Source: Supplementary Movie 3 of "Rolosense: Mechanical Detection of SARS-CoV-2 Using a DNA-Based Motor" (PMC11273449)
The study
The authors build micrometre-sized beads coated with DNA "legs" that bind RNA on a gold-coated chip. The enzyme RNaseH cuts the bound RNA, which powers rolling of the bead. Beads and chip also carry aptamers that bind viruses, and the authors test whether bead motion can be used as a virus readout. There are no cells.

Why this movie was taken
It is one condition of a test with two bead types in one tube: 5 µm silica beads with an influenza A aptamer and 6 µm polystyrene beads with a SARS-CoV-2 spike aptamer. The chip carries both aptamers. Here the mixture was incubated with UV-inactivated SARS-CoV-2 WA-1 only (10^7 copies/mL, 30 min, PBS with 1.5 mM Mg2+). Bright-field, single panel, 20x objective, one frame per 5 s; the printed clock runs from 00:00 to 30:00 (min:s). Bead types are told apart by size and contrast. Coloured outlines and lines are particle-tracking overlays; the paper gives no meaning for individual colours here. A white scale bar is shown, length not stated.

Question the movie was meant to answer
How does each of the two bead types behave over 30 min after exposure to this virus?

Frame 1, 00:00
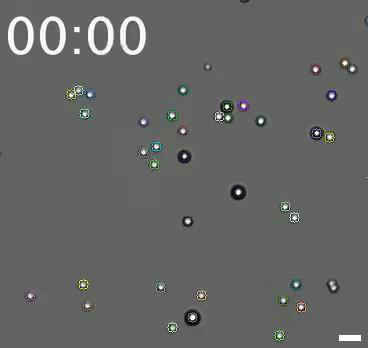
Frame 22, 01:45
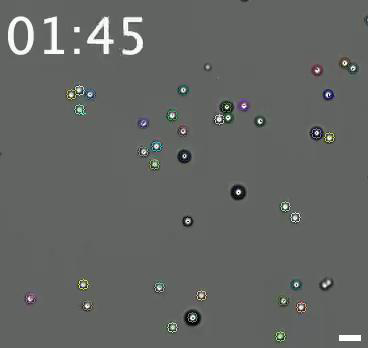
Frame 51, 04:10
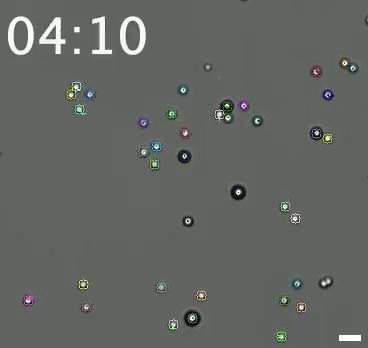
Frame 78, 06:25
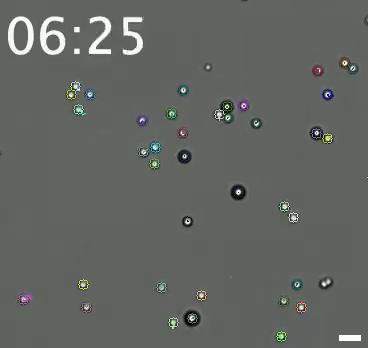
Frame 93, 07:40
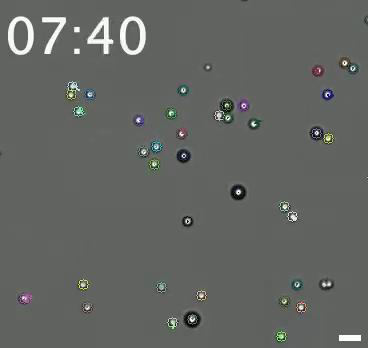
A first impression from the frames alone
Nearly all travelling motors end displaced toward the same side of the field, so headings are not independent. Compared with their 00:00 positions, all ten of these motors finish nearer the field's left edge, and most final trails lie to the right of their beads. Vertical components differ (the upper-right bead goes down, the strongest runner up). Still beads and a small untracked speck near the top edge keep their places, so stage drift cannot explain it. The runs occur at different times, so one brief flow pulse cannot either. This corrects my notes, which read the headings as independent. A burnt-bridge ratchet on a uniform RNA surface should have no shared direction. A slight chip tilt, slow steady flow or an RNA-density gradient might bias motors whenever they loosen. The largest dark bead creeps the other way. The axis was chosen after looking and only about ten movers contribute, so chance is not excluded. A bias would matter because displacement is the virus readout.

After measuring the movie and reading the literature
Glass DNA-motor beads drift one way; plastic don't
Enzyme-driven glass beads that should roll in random directions mostly end up on the same side in two movies, while plastic beads rolling beside them in one of those movies do not; a slight chip tilt would explain this but was not measured.

The untested part first: tilt, flow and gradients were never measured here, and no file allows the chip to be rotated or levelled. What follows is a seen bias with an inferred cause.

These beads roll because an enzyme destroys the RNA they have just stood on; nothing in that design picks a compass direction. Yet in the main movie 14 of 15 beads with more than 1.4 µm net motion end left (R=0.78, p=3e-5), while nineteen still beads average no shift. Steps of different beads are uncorrelated minute by minute, so this is a weak push felt whenever a bead is loose, not a flow pulse. The second half of the movie alone is not significant (p=0.10), and a few slow beads end right.

The informative comparison is the no-virus movie, where both bead types roll in one field. There 57 of 73 silica movers end left (R=0.47, 145°, p=5e-5), against 25 of 61 polystyrene movers (R=0.13, p=0.39); the classes differ with permutation p=0.0003, and both sides of the field give the same silica vector. Pooling the types hides most of this. The other two movies cannot decide: two silica movers in one, and 3 of 5 left in the other.

Of the first reader's candidates, flow and an RNA gradient should move the polystyrene beads too, and did not. Tilt fits, because silica is about twelve times heavier in water (handbook densities). Drift against spread suggests 1.5-2.6 fN, or about 0.14-0.23°, an order-of-magnitude inference for an active bead. Against it, polystyrene leans slightly the other way (+0.54±0.38 µm), the eight silica beads of the influenza movie give a discordant 0.6°, and material is confounded with aptamer and surface chemistry. A bead-specific phoretic effect fits equally well. I put tilt at 60%.

The source paper plots displacement size by bead type (Fig. 4) and centred clouds for other assays (Figs 1 and 2); I found no heading analysis in the text or supplement. The same laboratory, with the same silica beads, blamed a tilt above 0.2° when unengaged beads travelled together (PMC11823613), and slight flow is known to bias a protein burnt-bridge motor (PMC10891099). So the kind is known. What remains new is the shared heading during enzyme-driven rolling, and its absence in lighter motors in the same field, shown in one movie. Turning the chip by 180° and swapping aptamers between bead types would settle it.

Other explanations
Bead-specific phoresis or surface-chemistry effect in a salt, enzyme or light gradient, ~15%: fits the bead-type difference as well as tilt does; needs an aptamer or material swap, not excluded. Slow steady flow, ~8%: shear drag near a wall rises roughly with radius squared, so polystyrene should be pushed about -2.4 µm against +0.54±0.38 measured in the same field (inference on); no shared pulses. RNA-density gradient, ~8%: should steer both bead types and change across the field; neither seen in the no-virus movie; RNA was not imaged in these movies. Chance, ~5%: post hoc, but p=3e-5 in main and p=5e-5 with the same side in a second field. Tracking or drift artefact, ~4%: still beads fixed in main; forward and backward tracking agree within 2 px in 88 of 92 silica and 75 of 77 polystyrene beads after quality filters; both types share one frame.

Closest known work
PMC11823613 (opened by keyword), nearest: same laboratory format, same 5 µm silica beads and Ibidi channels. 'Occasionally, we had samples where all particles traveled in the same direction prior to UV-activation... likely due to a small tilt (>0.2°) that biased Brownian motion'. Same: silica, shared direction, tilt as likely cause. Differs: those beads were Brownian and unengaged. PMC10891099 (opened by keyword): slight background flow (~0.01 µm/s) biases a protein burnt-bridge motor and enzymatic action is modelled as amplifying drift. Same: weak push plus burnt-bridge. Differs: flow, dense beads only. PMC10214370 (listing only): influenza particles on receptor gradients. Left as new: a shared heading while RNaseH-driven motors are rolling, and its absence in lighter motors in the same field (one movie).

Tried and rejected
Two centroid trackers dropped because they swapped identities in clusters. First drift reference in the no-virus movie was circular (chose beads following the median, false -4 px), replaced by lowest-extent beads and debris. With both bead types pooled, that movie shows only R=0.21 (138 movers, p=0.003), and with the median subtracted headings look random (p=0.2 to 0.9). Neighbour headings correlate only within 15 px (mean cosine 0.23), so contact does not explain a field-wide bias. Einstein estimate in polystyrene gave small opposite-signed forces (-0.25 and -0.77 fN), within noise. Six literature listings gave nothing closer than the two opened papers.

